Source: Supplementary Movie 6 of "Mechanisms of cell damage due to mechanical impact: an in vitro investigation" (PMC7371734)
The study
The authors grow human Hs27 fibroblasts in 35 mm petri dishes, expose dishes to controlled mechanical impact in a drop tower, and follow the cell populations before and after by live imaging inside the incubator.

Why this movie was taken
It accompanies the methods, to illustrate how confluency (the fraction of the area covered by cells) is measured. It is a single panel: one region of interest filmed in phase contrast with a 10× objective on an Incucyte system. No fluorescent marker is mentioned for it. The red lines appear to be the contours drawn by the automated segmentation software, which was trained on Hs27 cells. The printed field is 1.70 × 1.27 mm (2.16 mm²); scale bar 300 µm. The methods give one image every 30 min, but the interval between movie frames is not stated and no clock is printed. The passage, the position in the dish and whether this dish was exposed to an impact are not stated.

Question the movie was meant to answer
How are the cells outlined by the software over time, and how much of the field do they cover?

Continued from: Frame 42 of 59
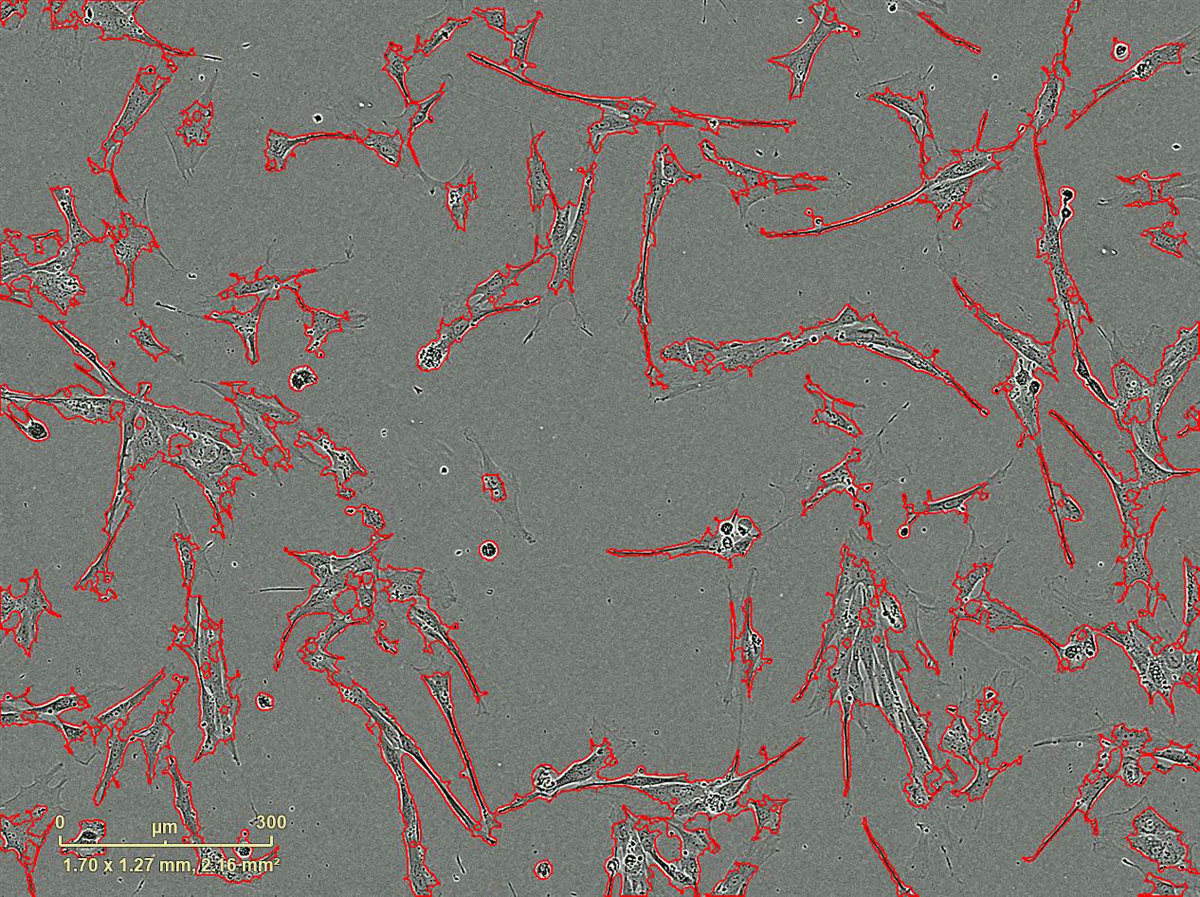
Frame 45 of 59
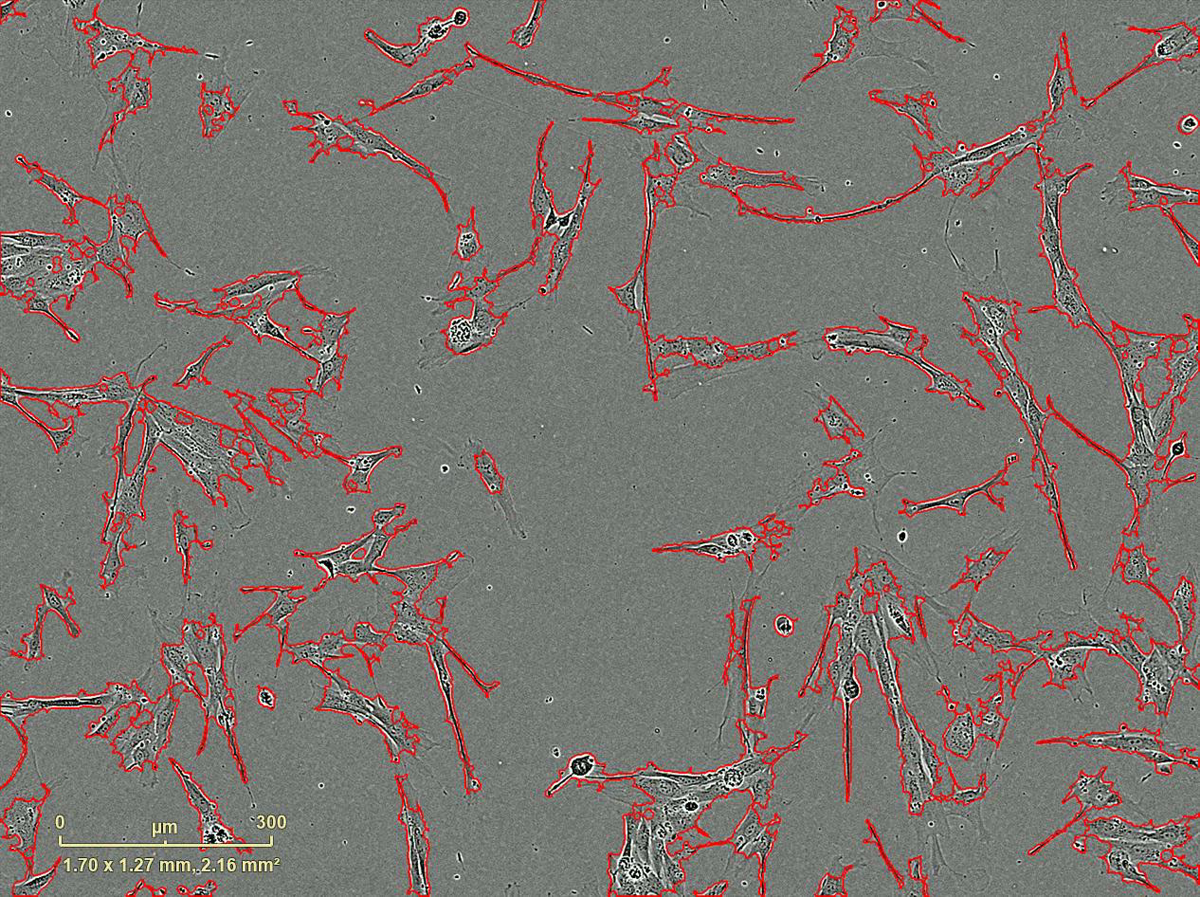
Several attached fibroblasts round up or re-spread, and the prompt re-spreading makes division the likelier reading for most. The doublet on the vertical chain is gone after one image, leaving a broader flat area there; since the spindle itself had rounded, spreading daughters fit better than a departing visitor. The ragged sphere above the left bundle also flattens into an elongated body after one image, which argues against death there. At lower left, a sphere on a thin spindle appears and is replaced by a long spindle. At far left, a dark oval appears to become two lobes, then flat, drawn-out cell bodies, a plausible division whose daughters I cannot separate.

The newest case is at bottom centre: a spindle whose long process reached its neighbour becomes a large dark sphere with a short residual tail in the latest image. Mitotic rounding fits, since dividing cells elsewhere dismantle most adhesions and stiffen their cortex; detachment or death would look similar. A dark bow-tie newly appears between the upper-centre spindles, but no rounding preceded it.

Links still turn over: the chain loses its upper connection, while the right-hand spindles join end to end. Coverage looks roughly level, because rounding shrinks outlined area just before division could add cells.

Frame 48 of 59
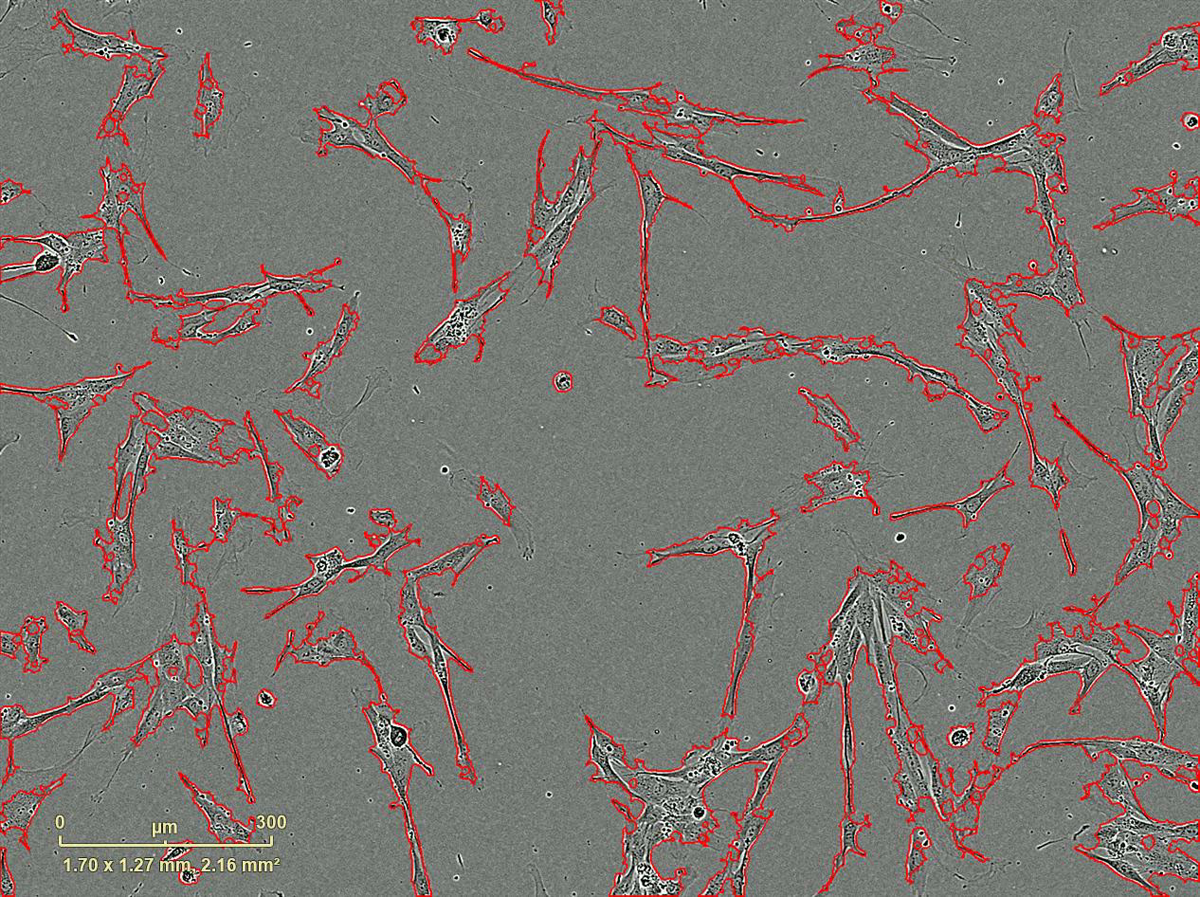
The fibroblasts complete some rounding episodes and begin others, which fits scattered, unsynchronised division. The sphere at bottom centre becomes teardrop-shaped after one image, then a flat, ragged-edged cell that now joins the group beside it. Such prompt re-spreading argues against death or loss and favours mitosis, but I cannot resolve two daughters. On the far right, a small dark body gives way to a dark doublet, then to flat cells, a similar candidate. Two more cells, one in the central bundle and one at lower right, are dark spheres for a single image and flat by the next. New dark spheres sit in a far-left cell and in a lower-left spindle. In contrast, the small triangular cell at left shrinks progressively into a coarsely granular sphere against its neighbour, so stress or death is as plausible.

Motility continues: two spindles in the open centre join end to end and stay joined, while the left spindle leaves the fan-shaped group. Near the right-hand chain, a tail fragment is outlined separately from its cell, probably after retraction. Coverage stays roughly level.

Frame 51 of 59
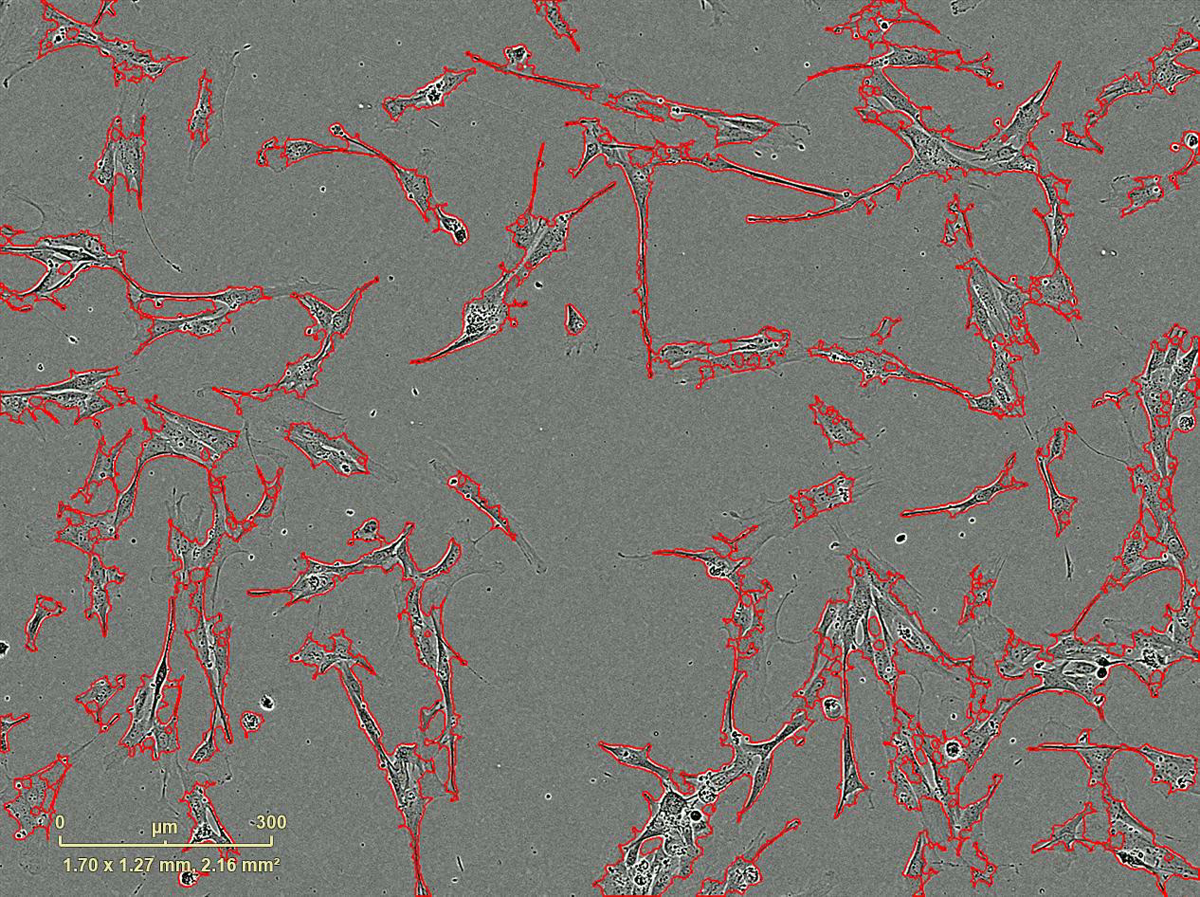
Several rounded fibroblasts flatten again within one or two images, so the case for scattered division strengthens. At far left, the dark sphere persists for one image, then gives way to flat tissue and now two spindle-like bodies around a gap, a good match to two daughters, though neighbours may contribute. On the lower right, one end of an elongated cell becomes a dark doublet after one image, then flat cells, as expected if daughters rebuild adhesions soon after cytokinesis. A second cell in that group is a sphere in the same image, and a further doublet sits among its neighbours in the current one. The lower-left spindle's sphere lengthens into a dense, two-lobed body and then flattens. The coarsely granular sphere I thought might be dying is gone after one image, so its fate stays open.

Links turn over meanwhile: the horizontal chain parts midway while its right end joins the vertical chain, whose lower spindle then breaks free. The stranded tail stays in place and thins, probably membrane left by retraction; the contour eventually drops it. Coverage looks level.

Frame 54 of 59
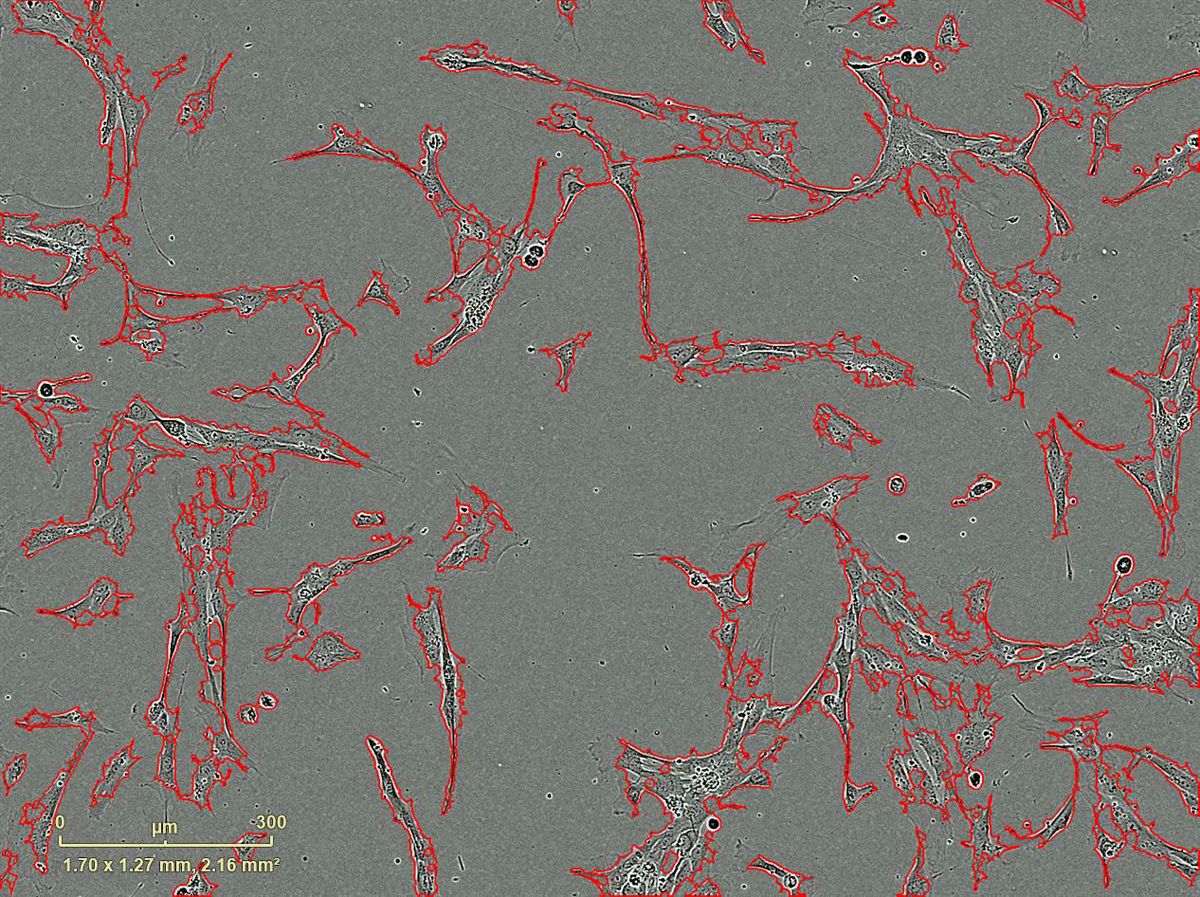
The fibroblasts add clear division candidates, because several attached cells round up where they were spread. The clearest is the isolated spindle in the open gap at right: it becomes a dark sphere with a short tail, then a narrow two-lobed body, fitting mitotic rounding followed by cleavage, although no nuclear marker confirms it. At top right, a horizontal spindle is replaced within one image by two equal dark spheres, and near upper centre a dark oval becomes a doublet. Beside the right-hand group, a long cell has just become a sphere on a stalk, probably held by a retraction fibre. Stressed or dying cells could also round, so re-spreading daughters remain the test.

Meanwhile, the lone oval cell at left joins the arched group, which lengthens into an aligned bundle, probably by contact guidance. The horizontal chain withdraws from the vertical one, leaving a pale tail. Coverage looks roughly level; the contour now includes a thin fibre present earlier, which is a detection change rather than growth.

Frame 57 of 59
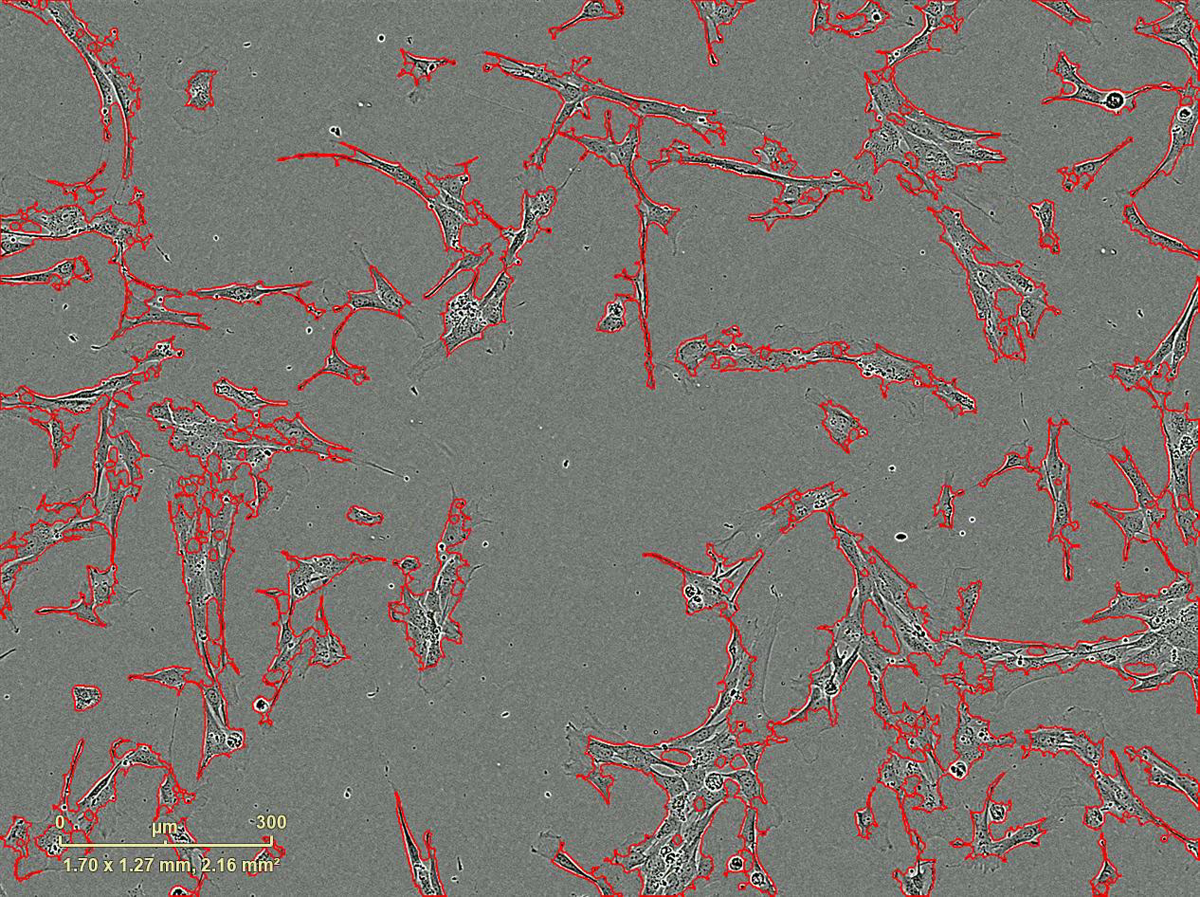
The fibroblasts now pass much of the re-spreading test set in the last note, so division is the best explanation for at least one rounding episode. In the open gap at right, the two-lobed body flattens after one image, draws out into a dumbbell with a cell body at each end, and is now two separate cells. Daughters in other cultures likewise rebuild adhesions and pull apart on a thinning bridge, although no nuclear marker confirms it. The doublets at top right and upper centre also flatten after one image. At upper left, a spindle compacts, becomes a doublet, then a single flat outline, so its daughters stay unresolved.

The long spindle at lower left shortens around a dense granular body, then spreads broadly against its neighbour, making lasting injury unlikely. A branched cell at upper right has just rounded between two retained arms, a new mitotic candidate. Coverage looks level or slightly higher: re-spreading restores area lost to rounding, and contours still miss pale lamellae.

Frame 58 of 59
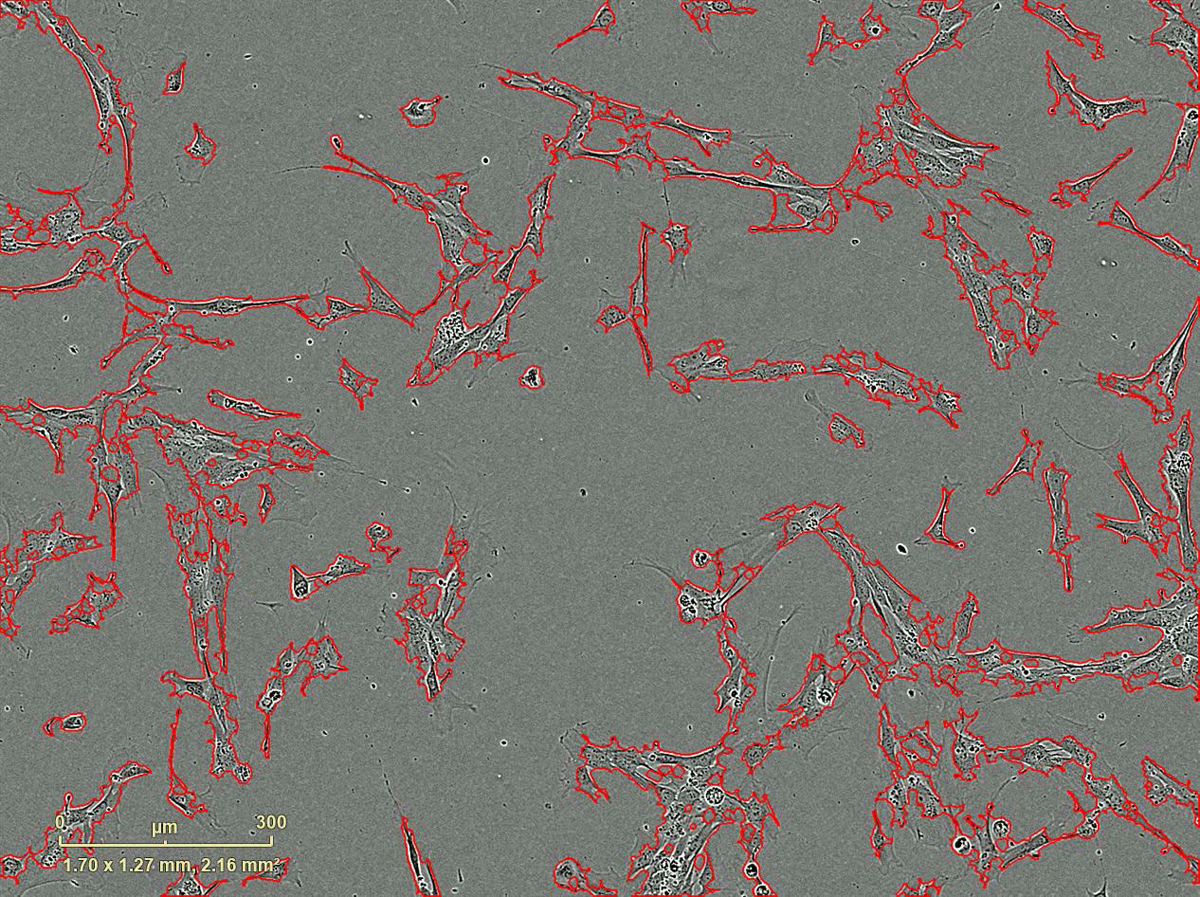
The fibroblasts turn rounding back into spreading within one image, which strengthens the mitotic reading without settling it. The branched upper-right cell that had rounded between two arms is now a flat, three-pointed body. Rebuilt adhesions would explain this, but one outline shows no daughter pair. The two small cells in the open gap at right, probably the separated daughters, lengthen into spindles, so they appear viable and motile. A new dark sphere near the granular cluster left of centre could be rounding or a settled visitor.

Links change as quickly. At left, a stretched spindle joins the ring of cells to the triangular cell's group, now linked to the granular cluster, while the cell hanging below is cut loose. The triangular cell at lower left-centre becomes two bodies on a narrow link, suggesting overlapping cells pulling apart or late division. The vertical column at upper centre breaks from its group.

Coverage looks level; the contour drops a broad pale lamella between the left bundles, underestimating area.

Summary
Hs27 fibroblasts need anchorage: adhesions to the dish let actin protrusions flatten them, and actomyosin tension then shapes and moves them. Only frame numbers give the timing; if each were one 30-min image, the 58 distinct images would span about 28 h, but this is not stated. At frame 2 most cells are spheres or flat discs, consistent with recent seeding. By frame 9 many have polarised, and by frame 22 spindles and branched cells dominate. Loosely settled spheres drift among them and become scarce after about frame 30; some probably attach late.

From about frame 17 the cells cycle between extension and retraction, making and breaking contacts. Bundles and chains form around open gaps, probably through contact guidance and shared tension. Attached cells round up and promptly flatten again, in isolated cases at frames 17 and 26 and repeatedly from about frame 36. The best cases run from sphere to dumbbell to separate cells (frames 38–41 and 53–57), so division is likely there. No lasting injury response is identifiable, and impact exposure is unknown.

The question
The movie answers both parts, within limits. The software draws closed contours around spheres and thick cell bodies (frame 2), follows branched spindles (frame 22), and merges touching cells into shared outlines (frames 34, 45, 58). It therefore measures area, not cell number. In frame 1 it outlines nothing although most cells are already there, faint and apparently out of focus. It often misses pale lamellae and fine tails, breaks along thin processes, and includes settled or drifting spheres, so errors run both ways.

No percentage is printed. Measured from the contours, with empty gaps enclosed by cells left out, coverage is about 6% at frame 2, 10% at frame 9, 14% at frame 14 and 17% at frame 22, then holds between about 16% and 18% to the end. Counting to the outer edge of the drawn line gives roughly 8% at the start and a little over 20% at the plateau. The early rise comes mainly from spreading. More than three-quarters of the field is still bare at frame 58.

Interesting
First, rounding in place is rare early and frequent after about frame 36. Cells may need to spread and recover from seeding before entering mitosis. At 30 min per image, the clearest division would take about 2 h from rounding to separation, near the 2–3 h reported for adherent human BJ fibroblasts (PMC5823655). I am fairly confident that some cells divide, but less sure of the delay, because early free spheres could hide mitoses. A live nuclear label and a cell-cycle reporter would test it.

Second, coverage stays nearly level while large gaps remain, cells gather into bundles and some divide. Daughters share one parent's material, so number can rise before area does; overlap, loss, emigration and missed lamellae may also contribute. Withdrawal after contact could also be contact inhibition of locomotion, described in embryonic fibroblasts (PMC4761371). I am fairly sure of the bundling, less so of its cause. Nuclear counts, membrane labelling and mild contractility inhibition would separate these explanations.

Third, retracting cells leave tails and beaded trails, and one cell carried an arm along such a track at frame 38. Migrating cells elsewhere leave retraction fibres bearing migrasomes (PMC11473597), so deposited membrane or matrix might guide neighbours. Confidence is low, since this is one case and the arm could be a joined remnant. Labelling membrane and fibronectin, then comparing movement on and off trails, would test it.

